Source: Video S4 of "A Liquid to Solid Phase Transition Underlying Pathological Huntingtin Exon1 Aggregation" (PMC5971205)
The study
The authors express huntingtin exon1 fragments with polyglutamine tracts of different lengths, tagged with GFP, in mammalian cells and budding yeast, and study purified protein in vitro. They use light and electron microscopy to compare the structure and material properties of the assemblies formed.

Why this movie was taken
It probes the interactions that hold together the weakly fluorescent "dim assemblies". One Saccharomyces cerevisiae cell containing dim assemblies is filmed, in a single greyscale fluorescence panel; brightness reports the tagged huntingtin fragment. 1,6-hexanediol, an alcohol that disrupts weak hydrophobic interactions, is added during the movie and later washed out with fresh medium. By the methods, this is 10% hexanediol with digitonin to permeabilise the cell, imaged in widefield at 30°C. One frame every 5 s; 232 frames give 19:15 min, so the last printed clock, read as 9:15, seems to have lost its first digit. No scale bar is visible in the two frames seen. The exact construct and the times of addition and washout are not stated; the strain is probably [rnq-] (lacking the Rnq1 prion).

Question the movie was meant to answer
What happens, if anything, to the dim assemblies when hexanediol is added and then removed?

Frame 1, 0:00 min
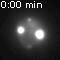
This budding yeast cell keeps its GFP-tagged huntingtin exon1 in two pools: a soluble one spread through the cytoplasm, and a condensed one in two large, rounded bodies near opposite sides of the cell. The fragment carries a short amphipathic N-terminus, the polyglutamine tract and usually a proline-rich region. From other work, the first two promote self-association, while prolines tend to slow conversion to amyloid-like fibrils. Yeast itself has no huntingtin, so the cell serves as a living test tube with its own crowding and chaperones.

The rounded outlines fit a liquid-like condensate, in which surface tension minimises area and molecules exchange with the soluble pool, but shape alone cannot prove it. "Dim" is relative to denser aggregates; here the display saturates, hiding internal density. Two much fainter spots near the cell edge may be small assemblies or larger ones out of focus.

Hexanediol will test what holds these bodies together. If weak hydrophobic contacts dominate, they should dissolve and the soluble signal should rise; tightly packed β-sheet fibrils should resist. Washout then asks whether assembly can restart, provided protein has not leaked out through the digitonin-permeabilised membrane. For now the assemblies are intact, probably before hexanediol acts.

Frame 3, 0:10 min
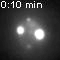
The two large assemblies hold together over these ten seconds, and nothing shows huntingtin moving from the condensed to the soluble pool. Both bodies keep their rounded outlines and bright, saturated interiors, although saturation could hide a modest loss from inside.

The cytoplasm looks slightly brighter in the latest frame, but the field outside the cell gains at least as much, so a diffuse veil has been added over everything and this is not evidence of dissolution. Stray light or solution handling probably explains it; protein leaking through a permeabilised membrane is possible, but it should dim the cell, which is not seen.

The two faint peripheral spots persist in place, which favours real small assemblies over a passing fluctuation. The upper one stands out a little less than before, as the veil or a small focus change would produce. Hexanediol either has not reached the cell or has not yet weakened the contacts enough to show, so resistance cannot be inferred yet.

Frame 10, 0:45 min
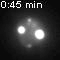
The huntingtin assemblies stay condensed while the cell's surroundings probably change. Around 0:30 the glow outside the cell drops abruptly and the cell blurs, then sharpens again by 0:40. This suggests that solution was exchanged, perhaps bringing in hexanediol, although a change in illumination or display could also lower the background.

The upper peripheral spot fades into haze at 0:30 and returns in nearly the same place, sharper than before, while the lower spot remains visible. Dissolution and reassembly at one site within ten seconds is unlikely, so the spot probably left focus briefly. Its return strengthens the case for a real small assembly.

The cytoplasm keeps its diffuse signal as the background falls, so there is no sign of major leakage or of the bodies releasing protein. The large bodies look rounder, but refocusing can explain that. If hexanediol has arrived, it may still be entering the cell, so resistance remains untested.

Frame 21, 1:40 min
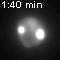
The huntingtin assemblies have begun to dissolve, most likely because hexanediol is now inside the cell and weakening the contacts that hold them. The two small peripheral assemblies go first. Both become less distinct at 0:55, but only back to their contrast at the start, so clear loss begins around 1:10: the lower one has almost merged into the cytoplasm by 1:20 and the upper one by 1:25. From about 1:10 to 1:40 the cytoplasm brightens by roughly a fifth to a quarter outside the probable vacuole, so protein is apparently moving into the soluble pool and mostly staying in the cell.

The two large bodies shrink only slightly from their size at 1:15 and are still as large as at the start. Because they are saturated, they could already be losing protein from inside, and some of the soluble gain probably comes from them, since the small spots hold little. Small bodies hold less material and have more surface for their volume, which probably explains why they vanish first.

Defocus could blur out the small spots, as at 0:30, but it would not readily explain a sustained cytoplasmic rise. Such early loss argues against tightly packed fibrils, at least in the protein released so far.

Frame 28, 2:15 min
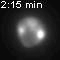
The two large huntingtin assemblies are now dissolving in parallel, and the smaller is nearly spent. It narrows steadily, drops below saturation at about 2:10 and by 2:15 is only a soft spot above the cytoplasm. This resolves the earlier ambiguity for this body: its core is losing protein, not just its edge. The larger body also shrinks but stays saturated at its centre, so its internal loss is still hidden.

The cytoplasm brightens slightly as they shrink, consistent with released protein joining the soluble pool. Photobleaching should dim both pools, and defocus would not easily spare the cell outline. Both bodies fade in place without visible fragments, suggesting that molecules leave individually or as pieces too small to resolve. The smaller-first order continues, as expected if all share similar weak contacts and differ mainly in material.

The darker region within the cell is probably the vacuole, which would exclude the soluble protein.

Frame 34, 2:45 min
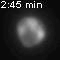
The larger huntingtin assembly now gives up its core, so almost no condensed protein remains. It falls below saturation around 2:30 and by 2:45 is only a soft spot modestly brighter than the cytoplasm. The loss is therefore internal, settling the doubt left for this body. The smaller one flattens into a faint patch by about 2:30 and then changes little, so it may be a last remnant or simply thicker cytoplasm.

No bright, resistant centre emerges as the bodies fade, which argues against a substantial fibrillar core and favours weak contacts throughout. In yeast treated with hexanediol and digitonin, non-amyloid Rnq1 prion-domain assemblies likewise dissolve while the amyloid form persists [PMC4522596]. Hexanediol is not perfectly selective, so this does not identify which contacts fail.

The cytoplasm holds within about 5% rather than brightening further, while the total light from the cell falls by about 15%. The protein leaving this body is therefore not fully accounted for: slight leakage, bleaching, dimmer GFP in hexanediol or spread into out-of-focus haze could hide it. The soluble pool itself persists and could reassemble after washout.

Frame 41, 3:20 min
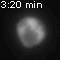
The huntingtin fragment is now almost entirely in the soluble pool, because the last large assembly finishes dissolving. Its soft spot fades mostly between 2:45 and 3:00, and by 3:20 it has merged into a broad band of cytoplasm no brighter than neighbouring regions. From the clear fading of the small spots near 1:10, the visible condensed protein has therefore taken roughly two minutes to disperse; in other work, yeast P bodies also dissolve within about two minutes in 10% hexanediol with digitonin [PMC4522596].

The faint patch where the smaller body lay hardly changes and now matches ordinary cytoplasm, so thicker cytoplasm, rather than a resistant remnant, is the likelier reading. The remaining unevenness probably reflects organelles: the dark region, likely the vacuole, still excludes the protein.

No bright core survives, strengthening the case against a substantial fibrillar scaffold, although oligomers or small clusters below widefield resolution could persist. The cytoplasm keeps its signal and the surroundings stay dark, so a large soluble pool remains for reassembly. The cell's total light is nevertheless about a quarter below its level at 1:40, and clipping hid part of that earlier light, so some leakage, bleaching or dimming of GFP cannot be excluded.

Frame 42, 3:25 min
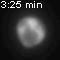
The huntingtin fragment stays dispersed, with no convincing sign that it is condensing again. The whole cell brightens within this single five-second step, including the cytoplasm, the darker probable vacuole and, faintly, the halo outside. Release from assemblies cannot readily explain this, because no visible bodies remain to supply the protein, and new synthesis would be far too slow. Reassembly should instead brighten discrete spots while draining the cytoplasm around them.

A shift in illumination or focus is the simplest explanation. A solution exchange could also contribute, by moving the cell slightly or changing the pH around GFP, but one step cannot show that washout has begun.

The brightest cytoplasm, between the vacuole and the cell edge, looks slightly more textured, yet it keeps its earlier broad layout and has no sharp border. It is therefore probably still soluble protein in a thicker part of the cell. Persistent, growing spots there would be needed to argue for renewed assembly.

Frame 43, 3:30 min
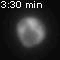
The huntingtin fragment stays dissolved, and the cell-wide brightening seen at 3:25 largely reverses within five seconds. Cytoplasm, probable vacuole and surrounding halo all dim together while their pattern stays the same, so this was most likely a flicker in illumination or focus rather than protein moving between pools. Leakage through the permeabilised membrane would also dim the cell, but a loss this sudden, straight after an equally sudden gain, makes that unlikely.

The brightest cytoplasm beside the vacuole fades with the rest and forms no compact, sharp-edged spot. That weakens the hint of new texture there and fits soluble protein in a thicker part of the cell. Condensation should instead have kept or raised local brightness as its surroundings dimmed. Conditions inside the cell therefore probably still prevent visible assembly, whether or not washout has begun.

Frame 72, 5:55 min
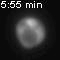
The huntingtin fragment remains mostly soluble, but its distribution is slowly becoming less even. The cytoplasm beside the probable vacuole, near the cell edge, brightens by under a tenth and grows more compact, mainly after about 4:20. The flanking cytoplasm on both sides of the vacuole dims by a similar fraction, while the thin cytoplasm at the opposite end of the cell brightens. Unlike the earlier flicker, this change is gradual and local, so illumination alone does not explain it.

Early reassembly is possible if hexanediol is falling, yet the patch is broad, soft-edged and far below the original bodies' brightness. The vacuole also looks rounder and better defined while the cell's outline hardly changes, so organelles probably shifted within the cell, leaving a thicker pocket of cytoplasm there. A small tilt or focus drift would also redistribute light in this way.

The overall signal falls by less than a tenth over more than two minutes, which argues against rapid leakage through the permeabilised membrane. Enough protein therefore remains to condense again, and a sharpening spot that drains its surroundings would show that it has begun.

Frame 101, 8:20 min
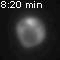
The huntingtin fragment stays mainly soluble, and the slow drift towards unevenness has nearly stopped. The bright patch between the probable vacuole and the cell edge holds its place for almost two and a half minutes, narrowing slightly without brightening or gaining a sharp border. The flanking cytoplasm dims a little, but the patch does not gain to match, so this looks more like bleaching, slight leakage or defocus than protein draining into a condensate. This weakens the case for early reassembly and suggests that hexanediol is still present.

The patch's persistence favours a fixed feature of the cell, such as thicker cytoplasm. It could also be the nucleus, which often lies against the vacuole, if soluble fragment has entered it; no nuclear marker tests this.

The surroundings brighten faintly in a single five-second step at 6:20, evenly out to the field edge, and then stay level. Slow escape of protein would build up gradually around the cell, so a change in medium, stray light or display is the better explanation, and most of the protein probably remains inside.

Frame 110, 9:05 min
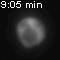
The huntingtin fragment stays dissolved to the end of this interval, but the cell's surroundings probably change. Until 9:00 the cytoplasm and the bright patch beside the probable vacuole fade only slightly, as slow bleaching or leakage would produce, while the halo next to the cell brightens in one step at 8:30. By 9:05 the glow outside the cell drops abruptly, much as it did around 0:30, and the cell dims by about the same absolute amount. A diffuse veil has therefore been lifted from the whole field, and the cell itself need not have lost protein. Fresh medium sweeping away hexanediol, along with any fluorescent material outside the cell, would fit and may mark the start of washout, although a lamp or display change could look similar.

The patch dims more than the flanking cytoplasm and blurs into it, while the vacuole's outline becomes more angular. A slight tilt or focus shift as liquid flows past probably explains this. It is the opposite of condensation, further weakening the idea that the patch was an early assembly. If hexanediol is now leaving, reassembly should appear as new compact spots while the cytoplasm dims.

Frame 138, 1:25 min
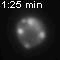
The huntingtin fragment is condensing again, so the dissolution is reversible. The clock has lost its first digit, making this 11:25. The protein stays dispersed until about 10:45; a spot then emerges beside the vacuole at 10:50, another at the far end of the cell by 10:55, and by 11:00 several more stand around the cytoplasmic rim. By 11:25 they are brighter and more compact. The cytoplasm between them stays level or dims only slightly while the cell's total light rises, so draining of the soluble pool is not clearly shown. Refocusing alone would not create separate spots that sharpen one after another, and new synthesis would be too slow.

The lag after the probable washout at 9:05, followed by abrupt onset, suggests that hexanediol had to fall far enough for the protein to become supersaturated. Many sites then probably nucleated within seconds of each other, giving more, smaller bodies than the original two large ones. On one side of the vacuole, two neighbouring spots become one larger spot lying between their positions in a single five-second step, from 11:10 to 11:15. This is best explained by fusion; one spot growing at the other's expense should be slower, though a tilt that overlaps them is possible.

The long-standing patch also sharpens and brightens, so it may now contain a condensate.

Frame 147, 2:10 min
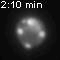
The renewed huntingtin assemblies have moved from nucleation into a slower phase: the same five bodies persist at the cell rim, with no new spots and no visible fusion. From 11:25 to 12:00 they brighten by only about a tenth or less. This could mean that the first burst of condensation used most of the protein in excess of saturation, leaving less to drive further nucleation or rapid growth. The cytoplasm does not dim measurably, however, so depletion of the soluble pool is inferred rather than seen.

In the last five seconds, to 12:10, the condensate within the patch beside the vacuole and the body at the opposite end of the cell brighten sharply. The diffuse signal beside the patch and the probable vacuole brighten too, while the bodies on the two flanks and the small one next to the patch dim slightly. Opposite changes this fast, in diffuse signal as well as in condensates, fit a focus shift or tilt better than growth or transfer of material between bodies.

The compact bright core strengthens the view that this patch now holds a condensate.

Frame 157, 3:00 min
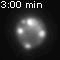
The five renewed huntingtin assemblies persist and may take up a little more protein, without new nucleation or fusion. The two bodies on opposite flanks of the vacuole are roughly a sixth brighter at 13:00 than at 12:10. The cytoplasm around them and even the probable vacuole brighten too, instead of dimming to supply them. New synthesis is unlikely to act so fast in a permeabilised cell, so a gain in focus, illumination or GFP brightness as hexanediol clears probably accounts for much of the rise.

The patch condensate, the body at the opposite end of the cell and the diffuse signal beside the patch lose most of their 12:10 jump within five seconds. They jump again, with the same pattern, only in the last step to 13:00, so the patch condensate's final lead over the other bodies may be momentary. The small neighbour does roughly the reverse, clearest around 12:35 and fainter at the end. Such abrupt, paired swings fit focus changes or tilting, with the bodies at different depths, and give no support to the small body feeding its larger neighbour.

The bodies barely move, probably because they are confined in the thin cytoplasm between vacuole and cell edge. This would limit encounters, so the absence of fusion does not argue against liquid-like behaviour.

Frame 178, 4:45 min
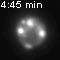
The huntingtin fragment probably shifts a little further into assemblies, but unevenly among the five bodies. The two on opposite flanks of the vacuole grow brighter and slightly broader, the nearer neighbour of the small body by about 13:20 and the opposite one by 13:50. The diffuse signal beside the patch condensate drops at once after 13:00 and then stays nearly level, so it does not show local soluble protein feeding this growth. Cytoplasm near the small body brightens meanwhile, so part of the gain may be focus or overall brightness.

The body at the far end of the cell holds nearly steady apart from sudden jumps lasting about five seconds, clear at 14:00, which the patch condensate and its surroundings share. Focus jumps explain these better than protein exchange. It is only slightly dimmer and more stretched along the rim at the end, as wetting of a membrane, loss of material or a small tilt could produce. The smallest body persists throughout, so there is no clear ripening in which small bodies feed large ones.

A faint swelling emerges beside the flank body across the vacuole from the small one, visible by about 13:55 and clearest from 14:30. It may be a new small assembly or just thicker cytoplasm.

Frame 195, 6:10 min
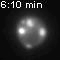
The huntingtin assemblies stay condensed, but their balance changes: the body nearest the small one keeps its saturated core to 16:10 and its bright area widens, mostly between 15:00 and 16:05, while the other four fade. The patch condensate loses its bright centre gradually, the body across the vacuole dims mainly after 15:45, the far-end body shrinks to a fainter spot and the small one loses more than half of its contrast. Renewed dissolution is unlikely because the cytoplasm does not brighten generally. Ripening, with material passing to the widening body, would fit. That body also edges inward and the probable vacuole's dark area shifts, however, so a focus drift or tilt that favours it, perhaps with bleaching of the rest, is at least as likely.

The faint swelling beside the body across the vacuole persists to 15:30 and is gone by 15:35, when that body looks taller. This could be fusion of a small assembly, as expected of a liquid. The body shows no lasting gain in light, however, and no neck or rounding-up is resolved, so tilt could equally have overlapped or hidden the two.

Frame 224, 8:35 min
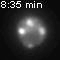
The huntingtin fragment stays largely condensed more than nine minutes after the probable washout, but the smallest of the five bodies disappears from view. Already weak at 16:10, it is last separable at about 17:00 and has merged into the diffuse cytoplasm by about 17:35, while its bright neighbour keeps a saturated core. Ripening is possible: a small condensate gives up molecules more readily because its surface is more curved, and they can diffuse to larger bodies. However, no recipient gains as it vanishes; the saturated neighbour's bright area even shrinks slightly.

Movement out of focus explains at least as much. The body across the vacuole dims and shifts toward the patch, the far-end body slides along the rim in the same sense round the cell, and the vacuole loses contrast, all consistent with the cell turning or drifting. In the last five seconds the patch, the cytoplasm beside it and the far-end body brighten together, repeating the sudden jumps seen earlier, so this is probably a focus change rather than released protein. With three larger bodies still prominent, general redissolution is unlikely. The bodies remain separate here, so no further fusion is shown.

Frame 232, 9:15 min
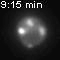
The huntingtin fragment ends the movie (19:15) still condensed in four visible bodies, about ten minutes after the probable washout. The patch condensate, the far-end spot and the nearby cytoplasm dim together in the first five seconds, which simply reverses the jump at 18:35; after that the patch condensate and the body across the vacuole fade slowly. The cytoplasm changes little or dims rather than brightening, so this is more likely focus drift or bleaching than redissolution. The body near the vanished small one keeps its saturated core, and the small one does not return, leaving ripening and loss of focus unresolved.

Across the movie, the assemblies dissolve in about two minutes and condense again at several sites, with no visible resistant core. This fits dynamic, liquid-like bodies held by weak, largely hydrophobic contacts rather than a substantial fibrillar scaffold. The best sign of fusion is the pair of young spots that became one within five seconds at 11:15. The elongated outlines of the patch condensate and the body across the vacuole could reflect confinement, tilt or unresolved neighbours. Hexanediol sensitivity reports weak contacts but does not by itself establish a liquid phase [PMC9758202], so liquidity is supported rather than proven.

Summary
This yeast cell holds GFP-tagged huntingtin exon1 in a soluble cytoplasmic pool and in condensed assemblies, and the balance depends on how strongly the fragments attract one another. At 0:00 most condensed protein sits in two large rounded bodies, with two faint spots at the cell edge. After a probable solution change near 0:30, the small spots clearly fade from about 1:10 and are gone by 1:30. The large bodies then shrink and lose their cores, and by 3:20 no distinct body remains. The cytoplasm brightens by about a quarter in places between about 1:10 and 2:00, so released protein joins the soluble pool. It stays dispersed, apart from one diffuse patch beside the probable vacuole, through a probable washout near 9:05. New spots appear between 10:50 and 11:00, and two of them become one between 11:10 and 11:15, probably by fusion. Five bodies persist at 13:00. The cytoplasm is not visibly drained as they grow. Later changes are uneven and partly due to focus, including sudden one-frame jumps; the smallest body is lost from view by about 17:35, and four bodies remain at 19:15.

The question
The dim assemblies dissolve and later re-form, consistent with hexanediol addition and washout. Loss is clear from 0:00 to 2:45, dispersal is complete by 3:20 and still evident at 5:55, and condensation is clear at 13:00 and 19:15. The movie answers this clearly for visible assemblies in this one cell, but only partly for mechanism. Solution changes are inferred, no digitonin-only control is shown in this movie, and hexanediol also affects other interactions and cell structures. The loss of bright cores argues against a substantial hexanediol-resistant fibrillar scaffold and supports weak, probably hydrophobic contacts. In similarly treated yeast, non-amyloid Rnq1 assemblies dissolve and re-form while amyloid ones resist [PMC4522596]. Hexanediol sensitivity alone does not prove liquid-liquid phase separation [PMC9758202], fluorescent tags can promote phase separation of huntingtin exon1 [PMC10825056], small clusters could escape detection, and liquidity itself was not measured.

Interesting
1. Four of the five renewed bodies (13:00) lie near the four original positions (0:00). Unresolved seeds, membrane-associated sites or simply the pockets of cytoplasm around the vacuole could guide assembly. I am fairly confident of the match, but not its cause. Repeated hexanediol cycles with vacuole and membrane markers, compared with randomised positions, would test it.

2. Condensed protein returns as more, mostly smaller bodies, which do not coarsen back into two within about eight minutes, despite the early merging of two spots. Rapid nucleation followed by slow coarsening, or altered material properties, could explain this. The redistribution is clear, but protein amounts are uncertain: the cell's total light falls by about a quarter from 1:40 to 3:20, then rises by roughly 40% from 11:00 to 13:15, with the cytoplasm and vacuole included. New synthesis is unlikely to do this, so focus, illumination or GFP brightness in hexanediol may contribute. Unsaturated z-stacks, a non-assembling GFP control, photobleaching recovery and longer imaging would help.

3. A diffuse patch beside the vacuole concentrates during the dispersed phase (5:55) and later contains a condensate. It could be thick cytoplasm, unresolved clusters or the nucleus. The patch is clear; its identity is not. A nuclear marker, a cytosolic reference protein and super-resolution imaging could separate these.

